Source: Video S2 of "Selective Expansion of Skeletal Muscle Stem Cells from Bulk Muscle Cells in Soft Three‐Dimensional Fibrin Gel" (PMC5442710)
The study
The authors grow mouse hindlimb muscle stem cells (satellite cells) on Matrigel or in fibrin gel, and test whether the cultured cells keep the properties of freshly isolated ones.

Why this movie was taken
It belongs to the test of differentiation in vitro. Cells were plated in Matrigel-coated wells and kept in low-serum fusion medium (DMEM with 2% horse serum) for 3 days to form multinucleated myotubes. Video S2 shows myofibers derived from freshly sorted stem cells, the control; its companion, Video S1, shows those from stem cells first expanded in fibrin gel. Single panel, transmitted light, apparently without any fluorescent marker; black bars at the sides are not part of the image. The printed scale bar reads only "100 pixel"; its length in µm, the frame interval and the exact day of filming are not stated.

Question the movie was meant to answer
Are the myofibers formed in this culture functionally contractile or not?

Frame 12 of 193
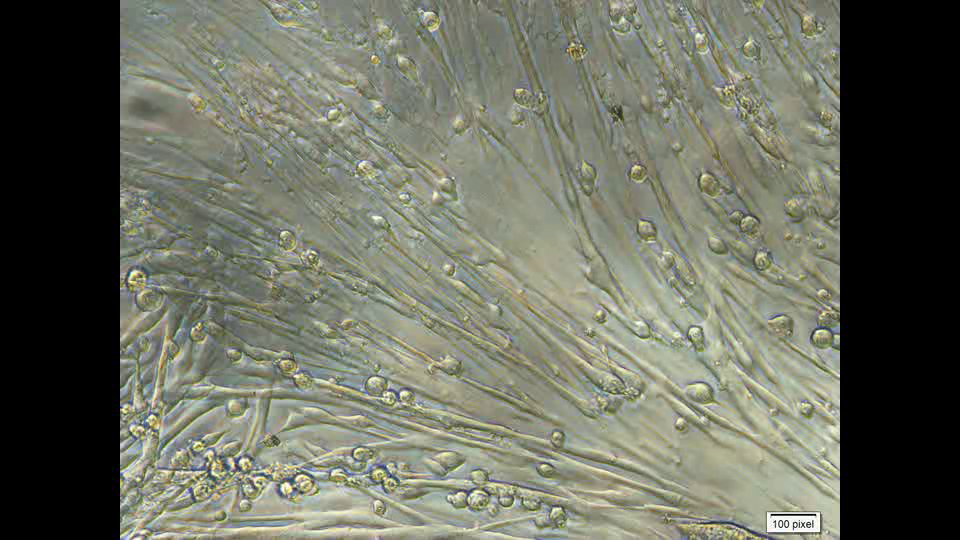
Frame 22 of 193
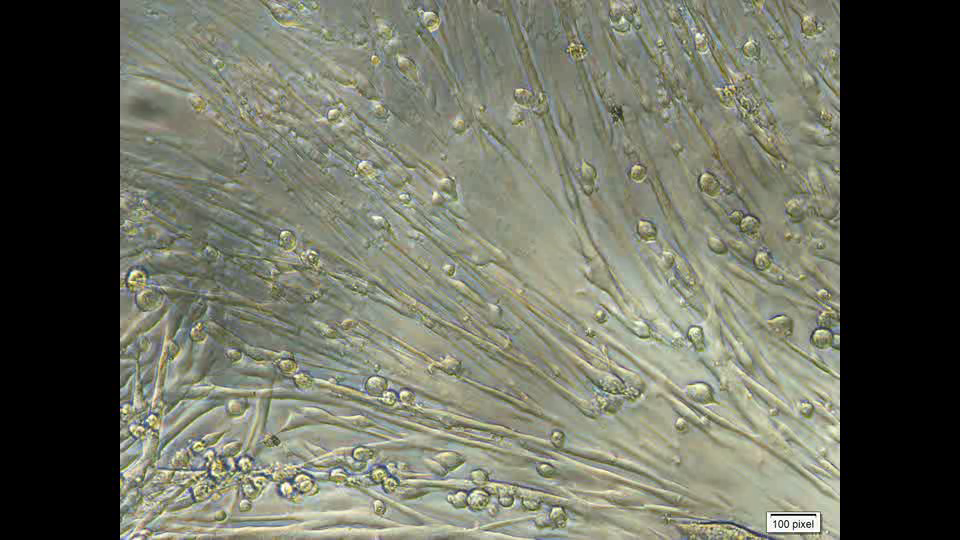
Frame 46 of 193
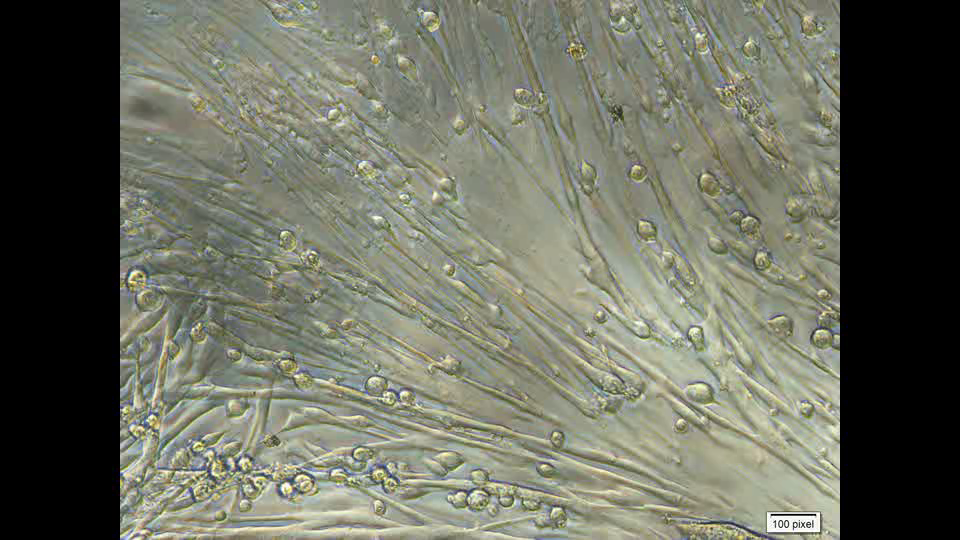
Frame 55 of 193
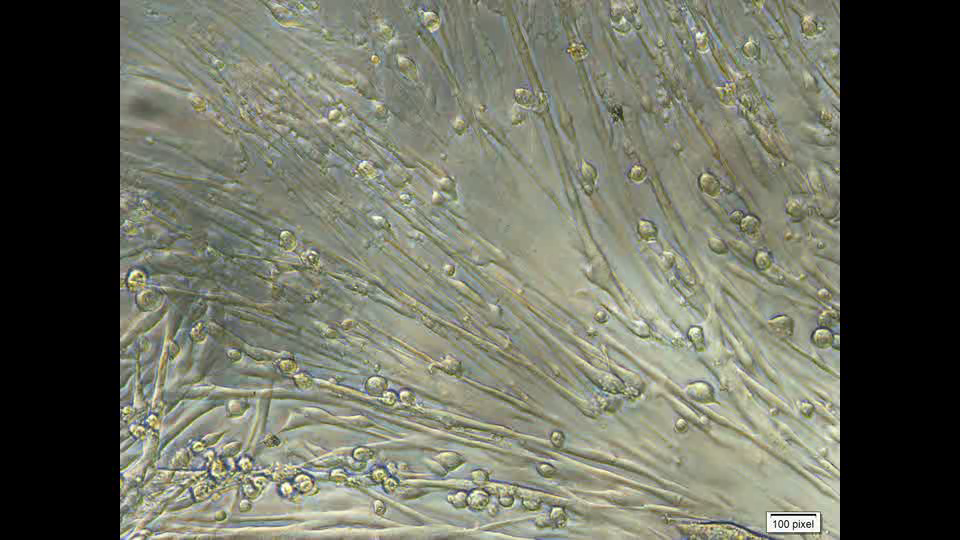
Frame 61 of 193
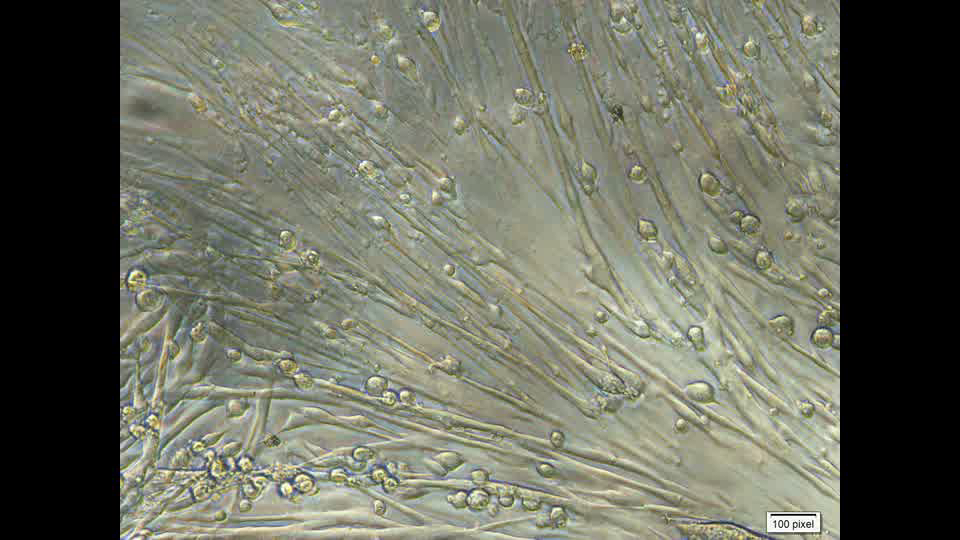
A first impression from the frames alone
The strong twitches may follow a hidden, skipped-beat rhythm and not be irregular. The frame-by-frame notes place the strong twitches at 11, 17, 41, 55, 61, 79, 109, 115 and 170. Their spacings are 6, 24, 14, 6, 18, 30, 6 and 55 frames, mostly multiples of 6 or close to one. If every fifth file frame is a repeated picture (separate finding), the spacings become 5, 19, 11, 5, 14, 24, 5 and 44 pictures. All nine twitches then lie within about one picture of a single grid of about 4.9 pictures. Several outer-set pulls (81, 131, 166, 179) fall near mid-cycle on that grid, though 152 does not. This would mean a slow pacemaker-like oscillation, in membrane potential or calcium store refilling, that reaches threshold on only some cycles, contrary to the notes' reading of an irregular rhythm. The grid was fitted afterwards to few events. The encoder is a serious rival because 6 frames is half the 12-frame refresh, although the twitch phase relative to that refresh changes between early and later events.

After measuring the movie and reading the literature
Hidden beat behind muscle twitches not established
Nine strong twitches in lab-grown mouse muscle fibres fall near a common time grid, but nine events including three equal short gaps fit that well by chance too often to claim a hidden pacemaker, and too few to rule one out.

The test that would settle this, a long recording of voltage or calcium, cannot be run on this film, and nine events are too few to decide by timing alone.

Myotubes grown from freshly sorted mouse muscle stem cells twitch by themselves here. The first reader proposed that the strong twitches are beats of a hidden regular clock with many beats skipped.

The twitches are real: 9 of 9 listed frames show sharp pulls of up to about 1.8 pixels, far above noise, with nearly the same spatial pattern. Every fifth frame is a repeated picture. Without repeats, all nine lie within 0.8 picture of a 4.9-picture grid, filling 9 of 27 slots. A medium pull at frame 157, also on the grid, was left out by the reader.

Is it a clock? Counting the period search, random timing with a minimum gap fits as well in about 3% of trials, or 1% with frame 157. Much rests on three equal 5-picture gaps: if doublets are allowed, p is 0.11-0.12 for nine events and 0.04 for ten; doublet starts alone give 0.30 and the other five intervals 0.18. A grid fitted to six twitches predicts the last three no better than chance, though 18% of simulated true grids do as badly. Against my reading, the period survives every leave-one-out test, and the fit quality is what a jittered true grid would give, favouring it 2.6 to 6 times over the random models. The reader's interval-shuffle test is insensitive, so I set it aside.

Nothing moves at skipped beats, but a movement film cannot show voltage or calcium, so the proposed mechanism is untested. The encoder is not the cause: pulls occur throughout its 12-frame cycle. Undersampling remains possible, as each twitch fills one picture and the frame interval is unknown.

Two spatial patterns are mixed. Frames 17, 55 and 115 are one group alone; 11, 41, 61, 109 and 170 add a full pull of a second, which also fires alone, mostly off the grid, and has none of its own. Their shared pictures suggest coupling (inference), already described in cultured myotubes.

The one companion movie shows no comparable grid. The paper says only that the myotubes contract; none of its five figures plots contraction. For this one field I conclude: irregular twitching with occasional doublets, about 75%; a skipped-beat clock, about 12%, neither shown nor excluded.

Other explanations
1. Skipped-beat pacemaker in the A myotubes: about 12%. For: R 0.87, p about 0.03, stable period, typical of a jittered grid. Against: doublet null, chance-level prediction of 3 of 3 later events, 18 of 27 slots empty. No movement at skipped slots (median -0.012 against -0.015 elsewhere), but movement cannot report subthreshold voltage or calcium, so this is neutral.
2. A preferred short re-firing gap (refractoriness or after-depolarisation) with otherwise random timing: part of the best explanation; explains the three 5-picture gaps. Cause untested.
3. Undersampled twitches as sole cause of 'skips': about 10%. Each twitch fills one picture and the frame interval is unknown, so beats could fall between pictures. Against: 9 of 9 amplitudes are 0.76-1.21, whereas random partial capture should give many intermediate values.
4. Encoder gating: under 3%. Strong twitches concentrate at mod-6 positions 0 and 4 (5, 1, 0, 0, 3, 0), but all 22 pulls spread over mod 3 (8, 8, 6) and the 12-frame cycle. The fit in file frames is weaker (R 0.845, p 0.06).
5. Stage shake or focus: rejected; motion is confined to particular tubes, with differing directions, while lower-left stays still.

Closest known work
Nearest, opened: PMC5095645: cultured rat myotubes fire spontaneously from day 3-4, often in concomitant bursts, with subthreshold potentials attributed to electrotonic spread from coupled myotubes or branch points. Same: spontaneous aneural contraction, coupled units. Different: voltage recorded; the passages read describe no intervals at multiples of a period.
PMC6190753, opened: mouse primary myotubes on a dense electrode array; average spiking about 5 Hz, synchrony by about a month, not every electrode joins every spike; >1 Hz activity attributed mainly to Na+, Ca2+ and Ca2+-activated K+ currents. Same: spontaneous activity with partial participation. Different: older cultures, no skipped-cycle analysis in the passages read.
Seven searches in all, titles and abstracts only, found no paper on skipped-beat timing of twitching skeletal myotubes. Left as new: only the untested possibility of such timing.

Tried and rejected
Shuffling the observed intervals (the reader's own refutation test) gives equally good grids in 33-42% of shuffles, but it is insensitive: on simulated true grids its median p is 0.23, because shuffled multiples remain multiples; I do not rely on it. Peak-threshold sweep: grid only at 0.5 and above; the lower thresholds add B-only pulls, so this argues against a field-wide clock, not against one in A. Autocorrelation: small peaks at lags 5, 14, 19, 24, 30, the same few intervals. Fixed-period test of the five non-doublet intervals gave p=0.02, but the period came from these data, so the free-period 0.18 is used. First ICA mixed encoder refresh into components and was replaced by template fitting on finer patches. Side finding, not the question: A and B share 5 pictures against 0.64 expected, beyond every circular shift; depends on the two-template model.

